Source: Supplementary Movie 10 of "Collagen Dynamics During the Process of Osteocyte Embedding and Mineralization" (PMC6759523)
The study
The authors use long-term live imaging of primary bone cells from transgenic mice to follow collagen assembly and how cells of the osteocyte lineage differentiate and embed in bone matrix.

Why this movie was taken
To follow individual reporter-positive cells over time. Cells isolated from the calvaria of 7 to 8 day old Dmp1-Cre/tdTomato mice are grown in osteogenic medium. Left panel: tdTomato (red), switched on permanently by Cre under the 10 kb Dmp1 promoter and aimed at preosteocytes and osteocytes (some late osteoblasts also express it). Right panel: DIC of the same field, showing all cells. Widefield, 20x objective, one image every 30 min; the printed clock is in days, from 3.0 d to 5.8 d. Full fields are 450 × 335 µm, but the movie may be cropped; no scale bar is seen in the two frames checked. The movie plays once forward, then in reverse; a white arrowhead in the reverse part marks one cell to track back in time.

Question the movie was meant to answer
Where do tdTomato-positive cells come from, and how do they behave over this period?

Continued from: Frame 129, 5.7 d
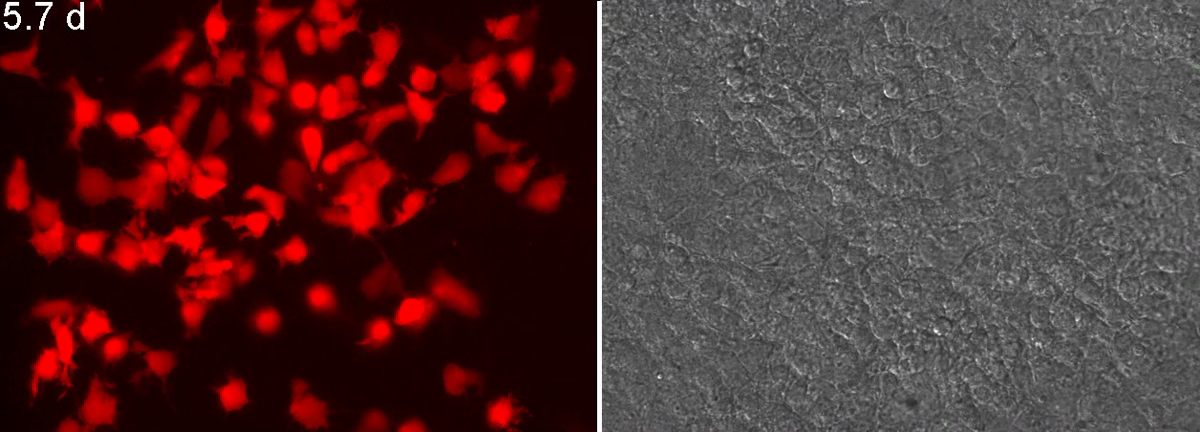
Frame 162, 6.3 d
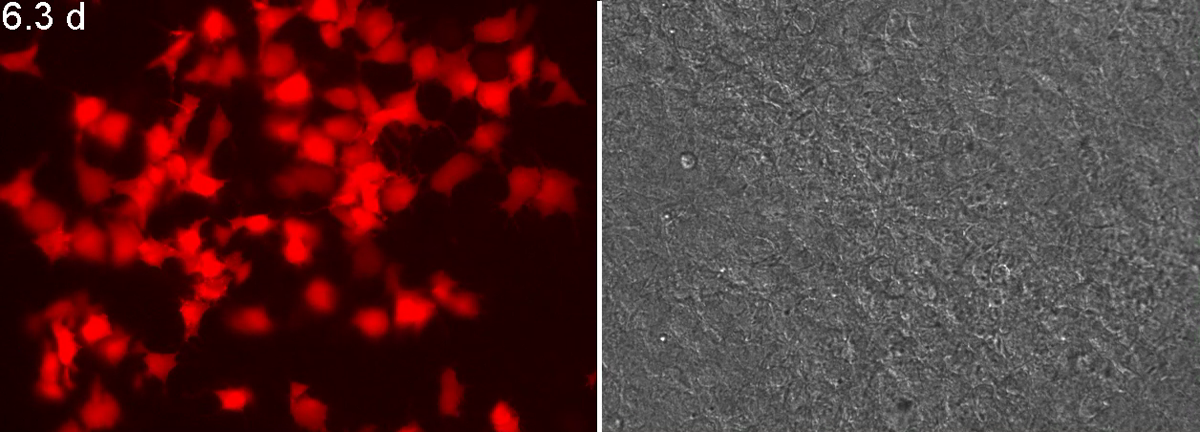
The labelled cells come almost to rest, completing a slowing that has built up since about day 4: by 6.2 d their typical movement over two hours is less than a tenth of what it was before 3.9 d. Up to about day 5.9 the stack still rearranges: the teardrop cell loses its pointed end and its neighbours change places. After that, most bodies keep nearly the same neighbours for about eight hours. A few act later. The fringed spindle shortens, becomes triangular and draws out a tail, then rounds against the central group by 6.1 and stays there, while a cell below pairs with a neighbour.

Around rounded unlabelled gaps, cells now send out thin processes, and in one gap a fine mesh builds up from about 5.9 and persists. Lasting processes on stationary bodies fit early dendrite formation better than the earlier spikes did, although retraction fibres remain possible. The lower-right candidate keeps its place but loses most visible spikes, partly perhaps through defocus.

The DIC texture also changes less between images, so unlabelled cells are probably slowing too, and the cause need not be specific to labelled cells. Accumulating collagen, stronger adhesion, maturation or a culture-wide decline could each contribute. DIC loses most cell outlines, but focus contributes, and there is no clear mineral, so embedding is more plausible yet unproven. Labelled number changes little.

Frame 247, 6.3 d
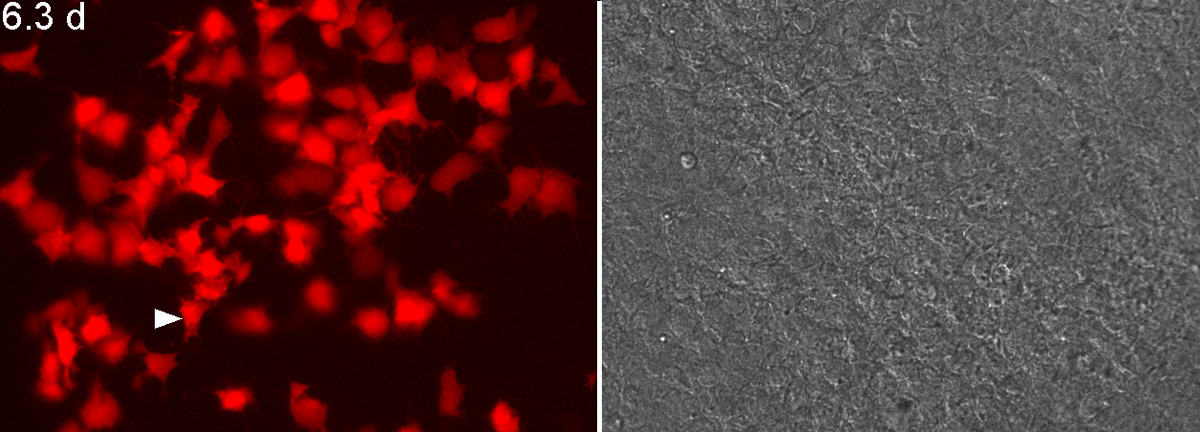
The culture does not advance here: the clock holds at 6.3 d while one cell is singled out, so the stillness says nothing more about slowing or embedding.

The marked cell is a small, angular tdTomato-positive cell at the lower tip of the left-hand chain. It touches labelled neighbours above and borders an unlabelled gap, where fine processes run along the edge. That position fits a cell settling into a connected group, but does not reveal how it got there.

Tracing it backward can separate the possible routes. If it fades in place to no signal, it probably recombined there and then accumulated tdTomato; if it merges with a sister through a rounded mitotic cell, it arose by division; if it stays bright but moves away, it migrated in already labelled. Because neighbours often overlap, a simple merging of outlines would not prove division.

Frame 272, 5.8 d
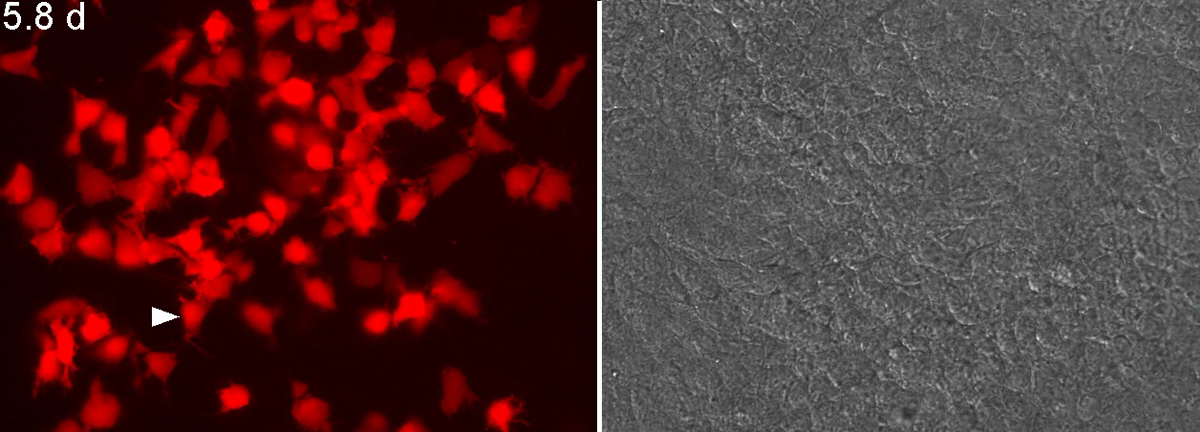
Traced backward over its last 12 hours or so, the marked cell was already tdTomato-positive and already settled at the lower tip of its chain. It stays close to the same place and labelled neighbours, with no separation from a sister or clear loss of signal, so whichever route brought it here acted before day 5.8. In true time order, it carries a thin trailing strand around 5.8 to 6.0 that is mostly gone later, while its body remains angular. This could be a retraction fibre left by an earlier crawl, or a process withdrawn as the cell settled.

The replay supports the late slowing. The fringed spindle still changes shape until about 6.1, whereas much of the field holds its arrangement. Around the central unlabelled gap, only a few strands exist at 5.8, and the mesh builds up toward 6.3, consistent with processes accumulating between settled cells. Whether matrix holds them there remains unknown.

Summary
Calvarial cells in osteogenic medium progress along the osteoblast lineage, and those that activate Dmp1-Cre become permanently tdTomato-positive. At 3.0 d about 30 labelled cells, many very faint, occupied mainly one crowded cluster. By 3.6 d more than 60 were visible, with faint cells brightening locally and signal appearing near the second cluster. The number then rose slowly until a second wave at about 4.6 to 4.9 d took it past 100, including isolated faint cells that brightened almost in place; afterwards it changed little. Labelled cells crawled, stacked, separated, rounded and respread, and many spikes and tails disappeared within an hour or two, probably reflecting actin-based protrusion, retraction fibres and reversible adhesion. Movement declined gradually from about day 4: two-hour displacement fell to about a third by 5.0 d and below a tenth by 6.2 d. A few cells, notably the ragged left-flank cell, settled early. Fine processes accumulated in an unlabelled gap by 6.3 d. Adhesion, crowding, maturation, matrix or culture condition could explain the slowing. DIC showed no clear mineral, so embedding remains possible but undemonstrated.

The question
The movie answers much of it. Labelled cells are motile soon after the reporter appears and lose motility progressively (4.1, 4.8, 5.4 and 6.2 d). Most new ones appear to arise by Dmp1-Cre recombination in cells already present, because faint cells brighten locally in both waves and no clear labelled mitosis was identified. Followed back to the start, the arrowhead cell supports this. At 3.0 to 3.1 d it is apparently one of two touching faint cells at the lower edge of the first cluster, where the arrowhead is dropped. Its signal more than triples by 3.9 d without a visible division; it wanders locally and settles from about 4.6 d, ending only about two cell widths away. It therefore did not arrive from far off or arise from a bright labelled parent during the movie, but its first activation precedes the recording, and its identity through overlaps at 3.8 and 4.2 to 4.4 d rests on the authors' arrowhead. Some division or immigration elsewhere cannot be excluded at 30-minute intervals.

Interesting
First, labelled cells repeatedly round and respread without visible division. This may be contractility during crawling or a response to imaging; I am confident of the cycling, not the cause. Inhibiting myosin or Arp2/3, marking nuclei and reducing light exposure would separate these explanations. Motility after Dmp1-Cre activation is not unusual: labelled cells also crawl out of cultured bone chips [PMC3765403].

Second, the second cluster gains label after the first. Local differentiation may spread, or each focus may mature on its own timetable; moderate confidence in the delay, low in signalling. A reporter of current Dmp1 activity, with one cluster ablated or its secreted signals blocked, would test this.

Third, cells slow for two days before a fine-process mesh appears. Matrix may progressively hold them: in another culture, fully embedded Dmp1-GFP cells did not appear to become more motile in response to parathyroid hormone [PMC4420268]. But DIC suggests that unlabelled cells slow too, and a companion field slows over the same days, so a culture-wide cause is possible; in another companion movie labelled cells still crawl after day 6. I am confident of the slowing, unsure of its cause and of the mesh's identity. Confocal imaging with fluorescent collagen, a mineral dye and E11/podoplanin or connexin 43 staining, plus collagenase treatment and a viability check, could distinguish these explanations.

